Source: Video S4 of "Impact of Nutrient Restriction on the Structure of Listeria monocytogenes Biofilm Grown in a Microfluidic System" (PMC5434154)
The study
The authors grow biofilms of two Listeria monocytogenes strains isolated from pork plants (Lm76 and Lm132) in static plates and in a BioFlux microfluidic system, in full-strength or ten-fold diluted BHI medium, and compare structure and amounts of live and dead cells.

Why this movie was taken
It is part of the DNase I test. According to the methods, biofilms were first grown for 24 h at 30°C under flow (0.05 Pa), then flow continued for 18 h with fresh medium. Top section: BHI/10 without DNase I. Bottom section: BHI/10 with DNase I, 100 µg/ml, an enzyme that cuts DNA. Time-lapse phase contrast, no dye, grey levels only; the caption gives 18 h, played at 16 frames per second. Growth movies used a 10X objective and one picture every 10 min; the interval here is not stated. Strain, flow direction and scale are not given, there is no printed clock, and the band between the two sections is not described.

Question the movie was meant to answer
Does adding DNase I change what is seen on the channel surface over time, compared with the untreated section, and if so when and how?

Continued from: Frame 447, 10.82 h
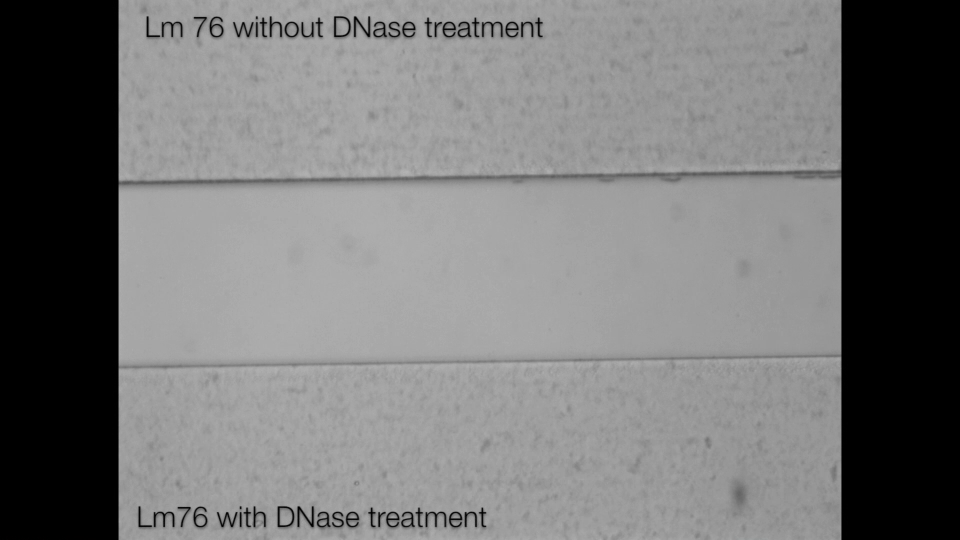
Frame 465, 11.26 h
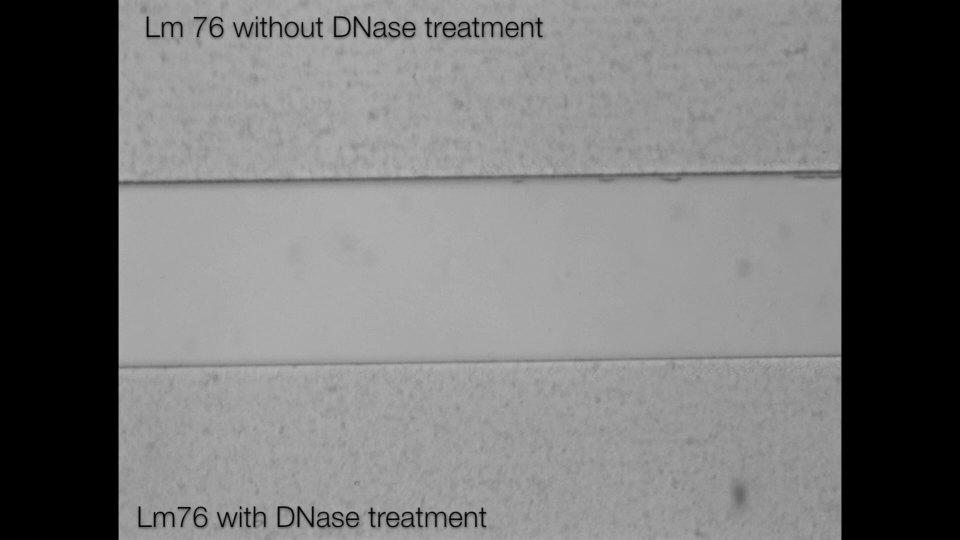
The DNase-treated Lm76 channel finishes passing its latest burst of aggregates but keeps filling with something finer. The small aggregates strung along it thin by 10.89–10.96 h and are almost gone from about 11.04 h. Meanwhile the channel goes on darkening, by a further 1–2%, and its ever-changing fine grain strengthens, while the untreated channel and the cell-free band do not change. Suspended cells probably now stream or drift through it in growing numbers: release as single cells or tiny groups in place of large pieces, as cutting exposed eDNA throughout a biofilm upstream might produce, or simply a medium supply turning turbid with growth.

The attached cells beneath still form a fine, continuous grain in the same pattern, without bare patches. Not everything near the wall is firmly held, though: one short row creeps slightly downstream while the wall and a tiny ring-like mark stay fixed.

The untreated community is essentially unchanged, and its elongated clump stays anchored. The two attached layers still look alike, so the difference between the channels now lies in the fluid rather than on the surface.

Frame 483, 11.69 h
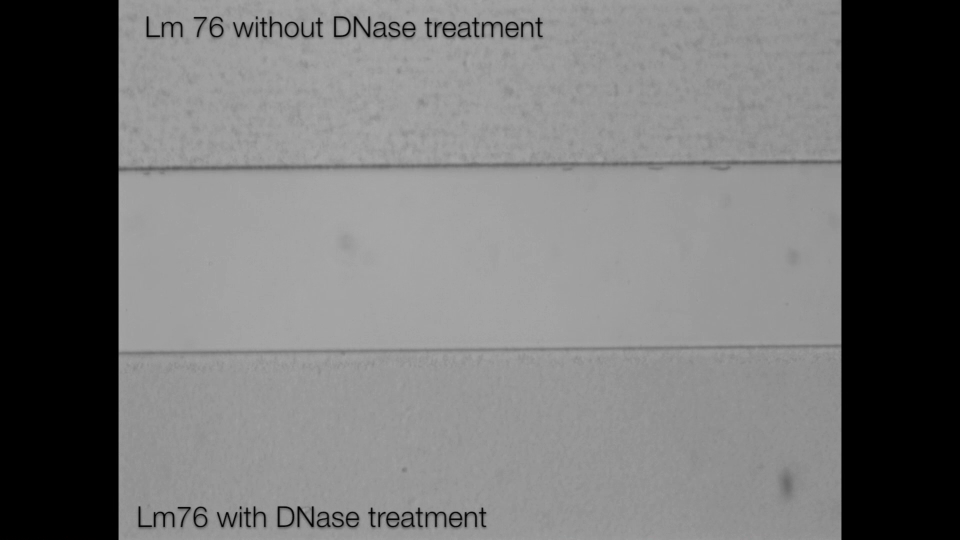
The DNase-treated Lm76 community has lost nearly all its visible attached layer, the first strong treatment difference on the surface. Its carpet of clumps and short rows is present at 11.26 h but gone by 11.30 h; the grain that remains changes from frame to frame, so it is mostly suspended cells passing over a nearly bare floor, and the channel is still darker than before the burst. A faint fringe along the wall remains, with the same marks seen there at 0.00 h. The untreated community keeps the same clumps in the same places, so handling or general flow alone is a poor explanation. Focus may exaggerate the contrast, but the wall and a tiny treated-channel mark remain clear.

Both channels jump together as the loss appears, so recording was probably paused and the stage moved, and the speed of loss is unknown; enzyme may have been added, or topped up, then. The loss fits work on another strain, whose dilute-BHI biofilm, after DNase, was almost completely removed once flow resumed (PMC4686886), and a companion movie of this study, in which a BHI/10 carpet disappears under the DNase label without any stage jump. Cutting eDNA probably weakened adhesion and let flow remove cells, against my earlier doubt that the layer depends on accessible DNA. The surface stays bare through 11.69 h; the blurred mark persists, so it is part of the device or debris.

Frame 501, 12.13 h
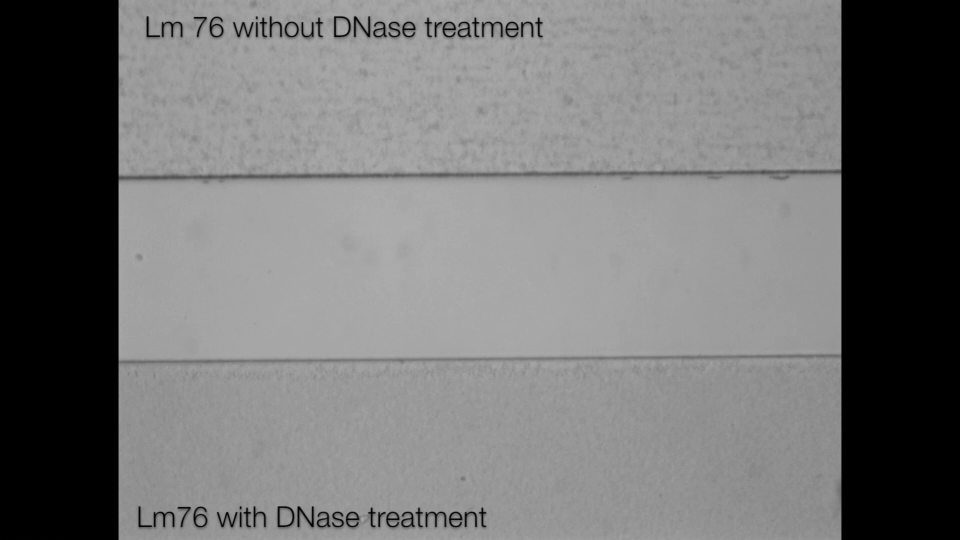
The DNase-treated Lm76 surface stays almost cleared, with no visible recolonization, while the untreated community keeps its attached layer. Nothing on either surface changes until 11.98 h, then both shift together with the walls by 12.06 h and settle partly back by 12.13 h, so this is stage movement rather than cells sliding. Untreated clumps reappear in the same pattern relative to the wall, showing that they remain anchored through the disturbance. The strip of treated surface newly brought into view is also smooth, so the loss extends slightly beyond the original patch. The thin fringe lining its wall repeats the marks present at 0.00 h, so it is probably device or an early deposit rather than surviving biofilm.

The treated channel stays dark and its fine grain keeps changing from frame to frame, so cells are probably still suspended above the floor, yet none build up on it. That fits eDNA-dependent attachment: in other strains, removing DNA also hinders the first attachment of cells (PMC4686886). A second jump without further loss means such a jump need not mark enzyme addition; routine repositioning is equally plausible. The blurred mark shifts with the channels, almost leaving view, so it sits in the device.

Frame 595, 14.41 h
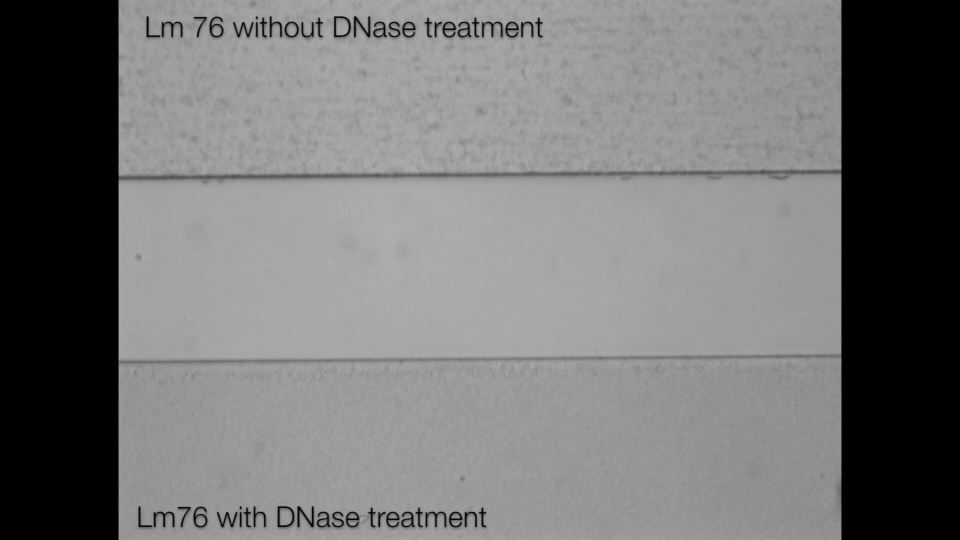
The two Lm76 communities have settled into a stable contrast: the untreated one keeps its attached clumps and short rows, while the DNase-treated floor stays nearly bare through 14.41 h. The same untreated clumps hold their places, with no clear thickening, so growth on dilute medium is probably slow or balanced by loss of daughter cells. The fringe along the treated wall also stays as it was at 0.00 h, so it says little about resistant cells.

No bursts of clumps cross either channel now. The treated channel is not empty, however: it remains several per cent darker than the cell-free band, with a fine grain that is renewed completely from one frame to the next while every fixed mark stays still. Cells or tiny groups are probably suspended there throughout, brightening only slightly toward the end as if thinning. Because candidates for landing seem present all this time and still no clumps form, failure to attach is a better explanation for the bare floor than a lack of arrivals, although weak flow contact or damaged cells could also explain it. One tiny speck near the downstream edge was already there by about 12.2 h and is too isolated to count as recolonization. The loss seems to have been a discrete step rather than continuing erosion.

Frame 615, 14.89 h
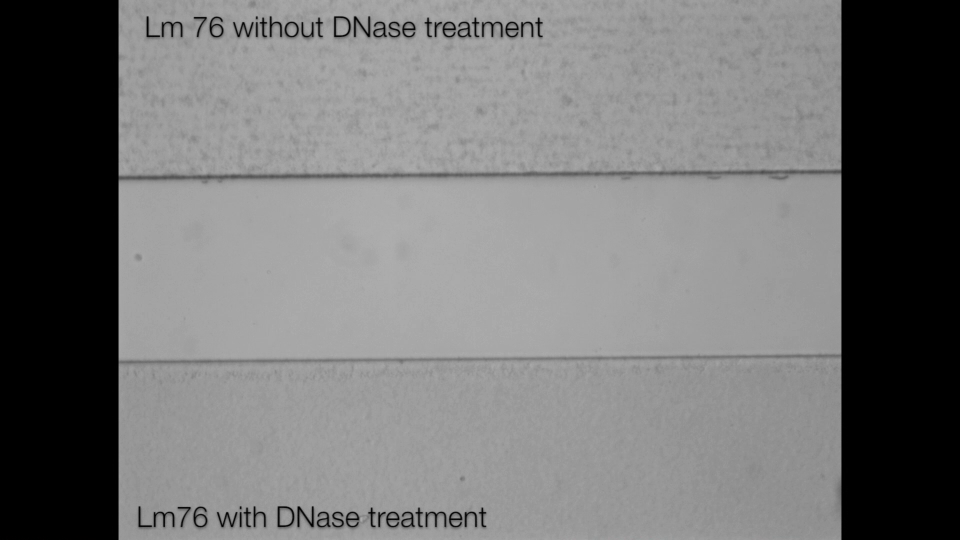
Neither Lm76 surface visibly changed: the untreated cells keep the same clumps and short rows anchored, and the DNase-treated floor stays nearly bare, with the fringe along its wall as before. The fine grain over the treated floor still differs in every frame and the channel is still darker than the cell-free band, though slowly brightening, so the suspended cells that probably cause both are still there, perhaps a little fewer.

The tiny speck near the downstream edge also persists, so it is probably stuck, but it has not grown into a cluster and may be debris. This half hour of nominal time is short for slow-growing cells on dilute medium, so the lack of regrowth here says little about whether cells left on the surface can divide. It does extend the time during which cells in suspension could have settled and did not do so visibly.

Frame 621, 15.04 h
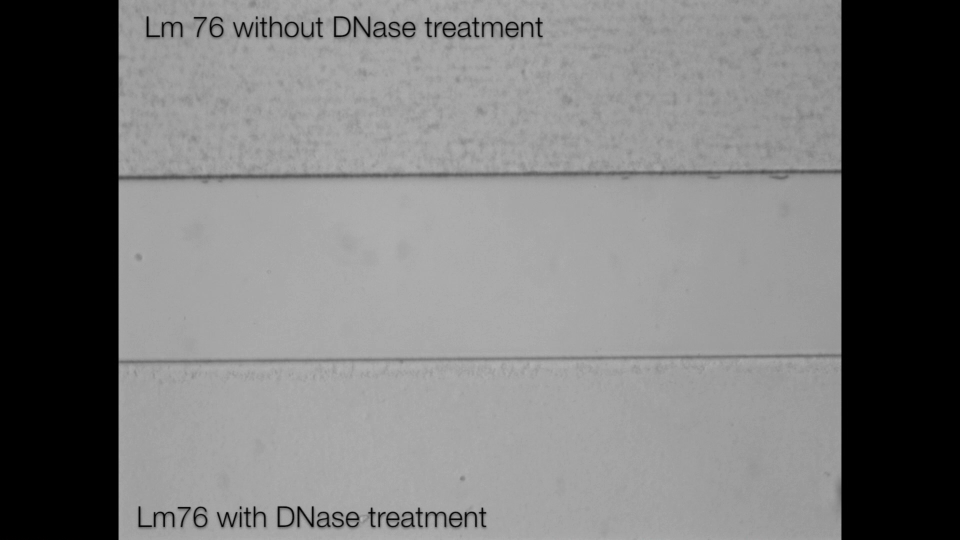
The fluid in the DNase-treated Lm76 channel has suddenly cleared. Through 14.99 h it was about 7% darker than the cell-free band and filled with a fine grain that changed in every frame; by 15.04 h the grain is gone and the channel is almost as pale as the band. Because that grain never kept a fixed pattern, it was not a last attached layer letting go. It was probably a suspension of cells or tiny groups that has been flushed out, leaving a floor that was already nearly bare.

Everything fixed stays put: the fringe along the wall and the tiny speck are equally clear, and untreated clumps keep their places and contrast, so neither a loss of focus nor a general change in light explains it.

Faint doubled walls at 14.92 h show that the stage was briefly displaced just before, so handling is a likely cause, for example fresh medium being supplied or flow being restored. How long the clearing really took is unknown. The cleared view gives the best look yet at the treated surface, and it shows no clumps or rows.

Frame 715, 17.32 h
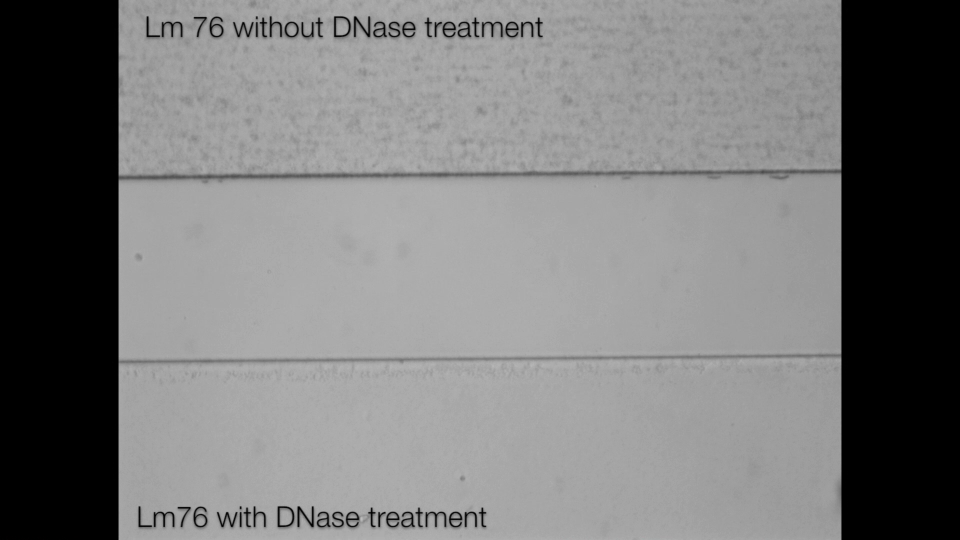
The untreated Lm76 community probably thickens a little, while the DNase-treated floor stays bare. The untreated cells keep the same clumps and short rows in the same places, but the clumps darken slowly, their contrast rising by about a tenth between 15.0 and 16.8 h before levelling. The walls stay equally sharp, so focus does not explain it; slow growth of anchored clumps on fresh dilute medium would.

The treated floor shows no clumps landing and no spread from the fringe along its wall. Its fluid stays clear, so few suspended cells are now passing and fewer chances to land remain. The picture is not frozen, since light level and clump contrast keep changing, so the lack of regrowth is a real observation, although nominal hours may overstate the time recorded.

The firmer result remains the earlier, abrupt loss of the treated carpet while untreated cells stayed attached. That fits accessible eDNA helping hold *Lm76* to the surface, though a single pair of channels cannot prove it.

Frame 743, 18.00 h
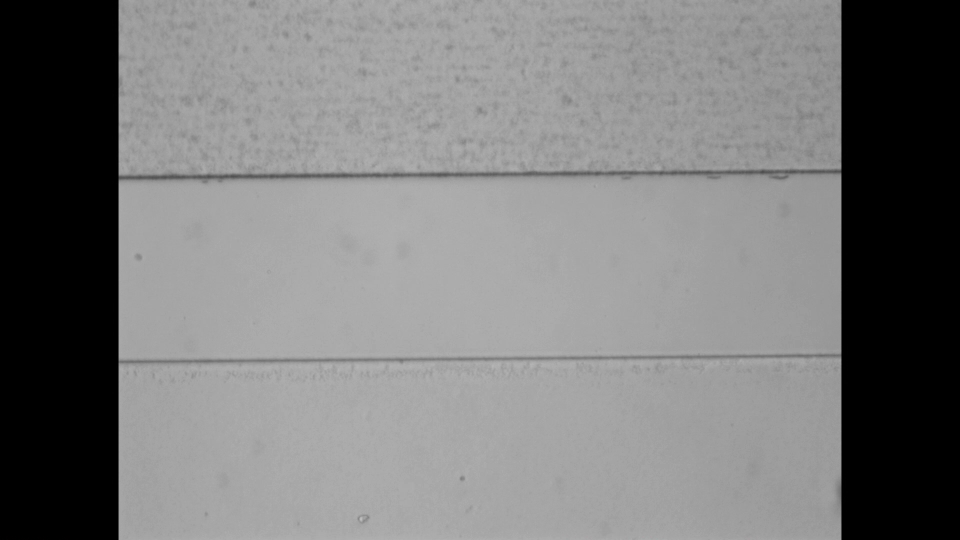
Neither *Lm76* community visibly changed to the end: the untreated cells keep the same clumps and short rows, some in the same places since the growth phase, while the DNase-treated floor stays almost bare beside the fringe that was there from the start. As the labels fade, the strips they covered match: biofilm continues in the untreated channel, and the treated floor holds only a few isolated marks. The small ring-like body there was already present at 0.00 h, so it is probably debris.

The movie's answer is therefore one abrupt loss of the treated carpet, between nominal 11.26 and 11.30 h, with no visible recolonization. It was preceded by bursts of aggregates and then by a turbid suspension that built up in the treated channel alone from about 9.9 h and cleared only at about 15.0 h. Accessible eDNA probably helps anchor most of this biofilm and helps cells settle. Uneven flow, a turbid medium supply or handling in the treated channel remains possible without a repeat or an inactivated-enzyme control. My nominal times span growth footage, a replay and several cuts, so they do not give the real hours of DNase exposure.

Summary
*Listeria monocytogenes* Lm76 builds a biofilm by dividing while held to the surface and to neighbours, as flow supplies nutrients and drags on weak attachments. From near-bare channels at 0.00 h, clumps and short rows built up in both at a similar pace over about 1.4 h. DNase labels came at about 5.1 h. Aggregates then passed over the attached layer in the untreated channel (partly replayed) and, from 6.26 h, in the treated one, until about 10.8 h. From about 9.9 h the treated channel alone filled with a fine, ever-changing suspension, probably cells. Between 11.26 and 11.30 h its carpet vanished, while untreated clumps stayed to 18.00 h. The suspension cleared at about 15.0 h. Accessible eDNA probably anchors much of the biofilm.

All views are of the same two channels. The stage shifts between recordings, most at 3.30 h, by just over half a field. The treated channel's wall fringe, speck and ring-like body were already there at 0.00 h, so they are probably device or early deposit rather than DNase-resistant survivors. Nominal hours are not exposure times.

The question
Partly. The treated surface does change: its carpet is present at 8.44 h and 11.26 h, gone at 11.30 h, and still absent at 12.13 and 18.00 h, without visible regrowth. Untreated clumps match in place across the same stage jump, so movement or general defocus does not explain the difference. A companion movie shows a BHI/10 carpet lost under the DNase label in a fixed field, and another strain's dilute-BHI biofilm behaved similarly (PMC4686886). When and how are not fully answered: the loss falls at a cut, and enzyme addition is not shown. The fluid changed before the surface did, from about 9.9 h, which could be enzyme-driven release or a turbid supply. One channel pair, without inactivated enzyme, cannot exclude a local flow disturbance.

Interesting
1. The treated carpet disappeared almost completely, leaving a floor like that at 0.00 h. The base may depend on one DNA-sensitive bond that fails collectively. Moderately sure of near-complete loss, unsure of mechanism. Test: image every few seconds through enzyme addition, with an eDNA stain, heat-killed DNase and collection of the outflow for cell counts.

2. The treated channel held a suspension before and after the loss, yet nothing settled on its floor. Cells may need intact eDNA to attach. Sure of the darkening and moving grain, unsure that it is cells or why it cleared just after a stage disturbance. Test: sample inlet and outlet for counts, and feed washed cells with and without DNase over a clean channel.

3. Cohesive aggregates crossed both channels (5.48 h untreated; 7.57 and 8.49 h treated), keeping their outlines while the layer beneath stayed put. Cells may bind each other through proteins, polymers or shielded eDNA. Sure of transport, unsure of the glue or whether enzyme was yet present. Test: treat collected aggregates with DNase, proteinase or glycosidases and measure dispersal.

